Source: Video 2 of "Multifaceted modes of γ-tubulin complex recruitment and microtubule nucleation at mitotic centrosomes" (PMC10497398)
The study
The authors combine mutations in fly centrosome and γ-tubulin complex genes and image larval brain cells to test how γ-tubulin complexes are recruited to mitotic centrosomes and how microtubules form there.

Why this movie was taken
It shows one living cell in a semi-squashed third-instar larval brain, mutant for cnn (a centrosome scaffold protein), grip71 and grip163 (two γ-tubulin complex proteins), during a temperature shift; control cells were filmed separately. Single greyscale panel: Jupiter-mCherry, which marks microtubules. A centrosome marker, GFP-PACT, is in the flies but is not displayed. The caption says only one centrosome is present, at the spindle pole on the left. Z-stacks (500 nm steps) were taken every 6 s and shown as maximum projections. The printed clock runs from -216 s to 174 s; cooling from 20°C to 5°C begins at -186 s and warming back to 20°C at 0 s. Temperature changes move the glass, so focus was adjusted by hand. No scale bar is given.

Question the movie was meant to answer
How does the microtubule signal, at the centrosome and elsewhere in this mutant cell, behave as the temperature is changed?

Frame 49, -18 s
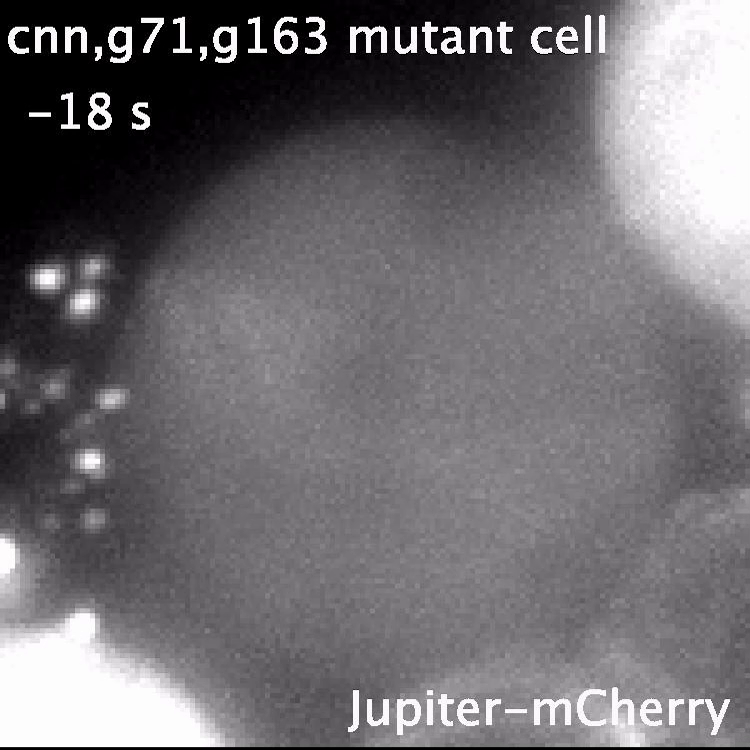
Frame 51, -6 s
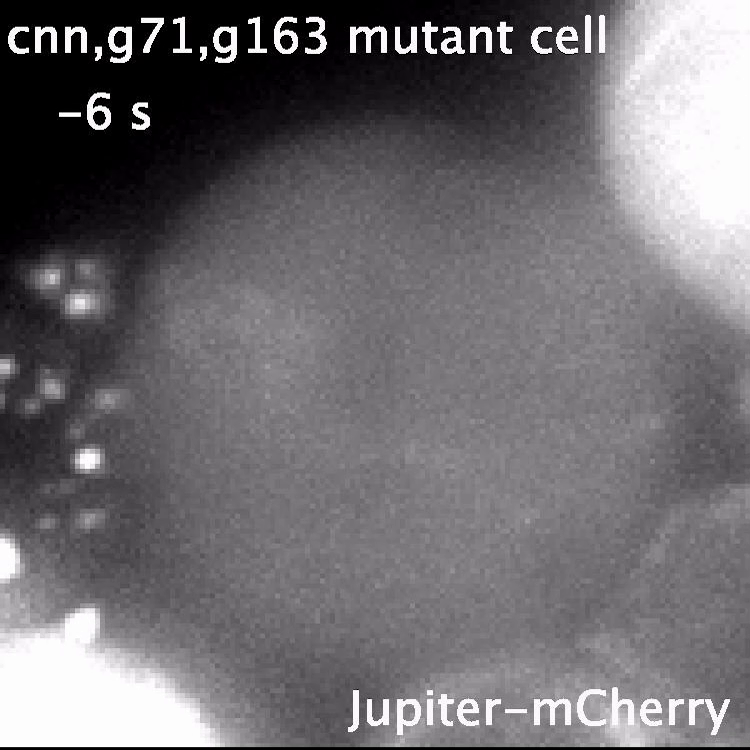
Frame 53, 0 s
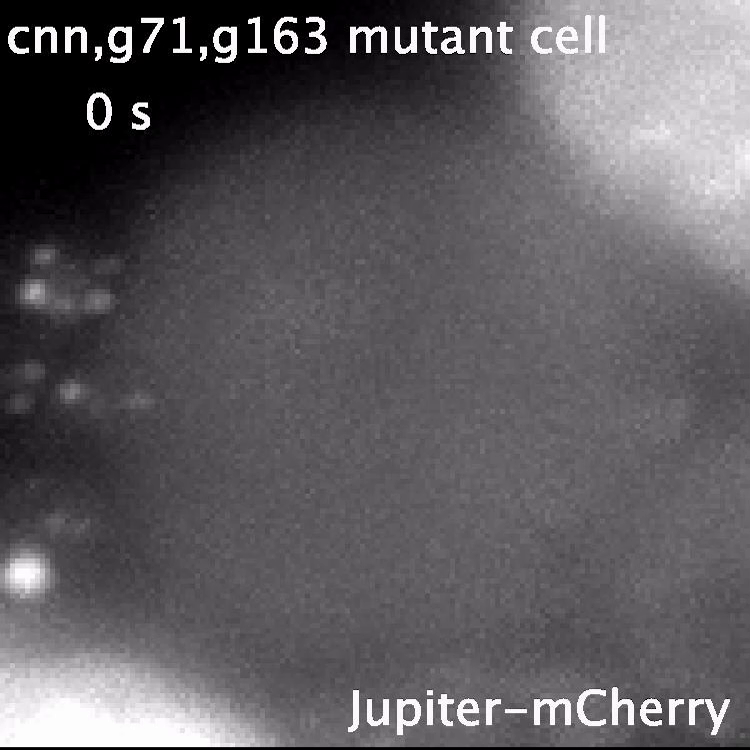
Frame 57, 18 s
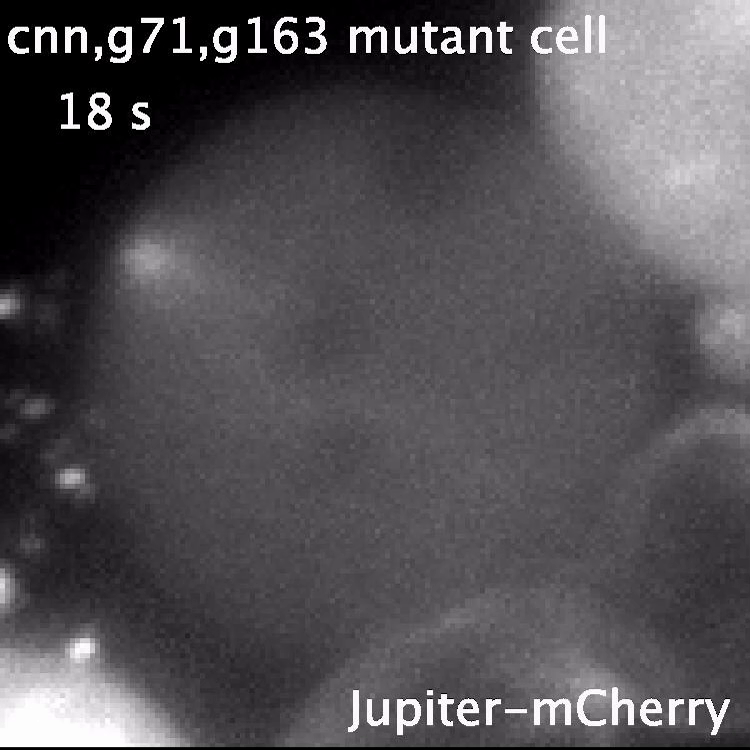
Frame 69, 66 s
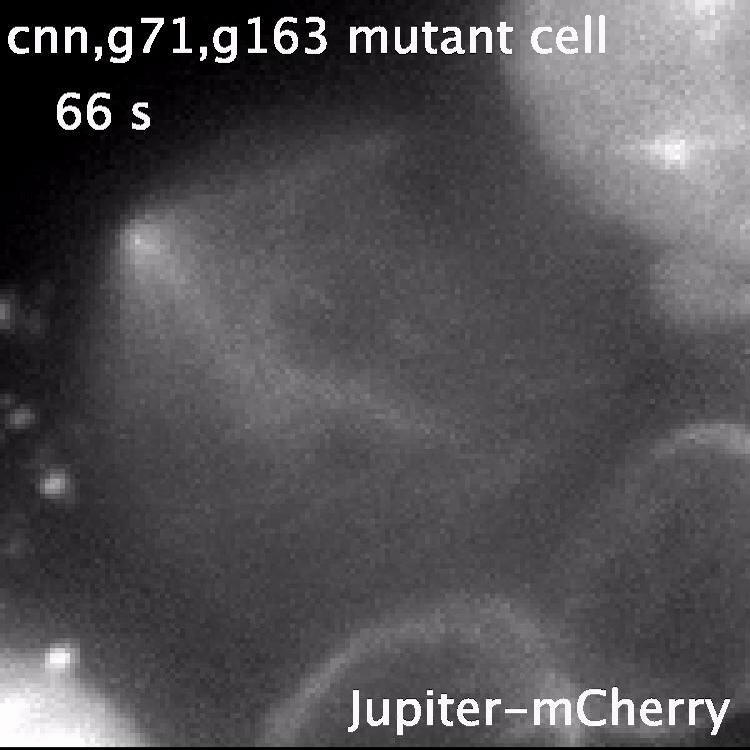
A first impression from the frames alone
Centrosome restarts microtubule assembly within 12 s, then reaches a low plateau. Seen: no polar focus is visible at -18 s with sharp puncta; a compact focus is present at 12 s, before any clear fibre joins it, and it brightens little after about 24 s while the bundle goes on filling in. Inference: this centrosome concentrates some nucleating or elongating activity despite the triple mutation, but with few sites. A local Msps and TACC pool, residual γ-tubulin complexes, or undetected stubs could each give quick onset and low ceiling.

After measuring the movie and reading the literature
Mutant centrosome regrows microtubules fast after cold, but weakly
In one filmed fly cell whose centrosome should gather almost no γ-tubulin, microtubules reappear at that centrosome within about 12 seconds of rewarming and level off at roughly half their earlier brightness, which is what the source paper already filmed, plotted and explained.

A fly brain cell lacking Cnn and Grip71 and depleted of Grip163 was chilled until its spindle faded, then rewarmed. The reader saw its one centrosome relight quickly and then stay dim. The pixels agree, for 1 centrosome in 1 cell.

First, what cannot be claimed. The frames at 0 and 6 s are out of plane, so onset lies between -6 and 12 s. 'No focus' has a floor: an artificial focus half as bright as that at 12 s would be seen in the cold frames, one a fifth as bright would be lost. A diffuse remnant persists inside the pole almost to rewarming. This cell cannot exclude small stubs, nor tell nucleation from elongation.

What is seen: pole signal above cytosol falls from about 132 grey levels, near saturation, to about zero, then reads 37, 57 and 67 at 12, 18 and 24 s, and stays between 53 and 79. At 12 s only a short tail leaves it; the bundle nearly doubles later while the focus is level.

Quick restart is not special to the mutant. Both control centrosomes in Video 1 relight by 6 s; they pass their pre-cooling level (159 vs 135, 94 vs 67) but later sink below it. In the second mutant movie, EB1 returns at chromatin by 2 s and clearly at the centrosome by 8-10 s; control EB1 foci are bright by 3 s.

The paper reports all of this. Its legend says recovery is immediate but slower and less intense than control. Figure 3 appears to show this cell and averages 10 mutant centrosomes. Figure S2B is less tidy than the average: by eye about 2 of 10 traces reach zero before warming, and about 2 of 10 end at or above their own start. Stubs may therefore contribute in most cells, although regrowth after 40 min on ice argues against them as the main cause. γ-tubulin in this genotype shows no mitotic rise, about 4% of wild type, while Spd-2 is kept at about 38%. Adding msps mutation cuts centrosomes with asters at 30 s from about 94% (n=53) to 38% (n=61).

Msps-promoted nucleation without γ-TuRCs is about 75% likely as the main cause here: inferred for this cell, supported by fixed-cell genetics in others, and incomplete even there. 'Few sites' is untested. The observation is correct and is the paper's own result; what is left, the bundle lagging the focus, is one cell and expected.

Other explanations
1. Regrowth from undetected cold-stable stubs: 15% as main cause; may add in most cells. For: detection floor 20-30%; about 8 of 10 paper traces stay above zero; slower cold loss, half-life 45 vs 22 s. Against: the traces reaching zero still recover; 40 min cold does not stop regrowth. Deciding test (longer cold on this same centrosome, live) cannot be run here.
2. Residual γ-tubulin complexes: 7%. For: grip163 allele is a severe depletion, ~4% γ-tubulin stays. Against: no mitotic rise; the paper calls the interphase pool non-functional in nucleation.
3. Refocusing creates the event: 2%. For: frames 53-55 off-plane. Against: sharp frames at -30 to -6 s would have shown a focus of half the 12 s size.
4. Display, bleaching or temperature causes the low level: 1%. Whole field dims at 0 s in control also, but mutant cytosol is still ~0.88 of pre-cooling.
5. Concentrated α/β-tubulin: unlikely; none at wild-type centrosomes in 7 example cells of Fig. S3; the mutant is not in that figure.

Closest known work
PMC10497398 (opened): nearest. Same movie, observation, population plot and mechanism. Left over: only the lag of the bundle behind the focus, in one cell.
PMC3254605 (opened in part): γ-tubulin-depleted C. elegans embryos still display many microtubules; different animal, three-dimensional reconstructions, no cold regrowth in passages seen.
PMC6158006 (abstract only): yeast Stu2 (Msps family) with Spc72 nucleates in vitro without γ-TuSC.
PMC9879976 (abstract only): ch-TOG needed for interphase centrosome nucleation, but acting with γTuRC.
Hannak 2002, Rogers 2008, Zheng 2020, Tsuchiya and Goshima 2021: cited by the source, not opened.

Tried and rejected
Corrected: my first control measurement used a window that missed the lower pole before cooling (48 instead of 67); remeasured in a check, and the overshoot holds but is smaller (1.4x, not 2x). Control late levels fall below pre-cooling, which I had not stressed.
Fixed-position pole measurement failed from cell-edge drift (to -66). Windowed maxima in cold frames often hit interior remnant, so they are upper limits. Timing to 6 s rejected (off-plane). Rates compared across movies rejected (saturation, display scaling). Literature searches gave nothing closer than the source.

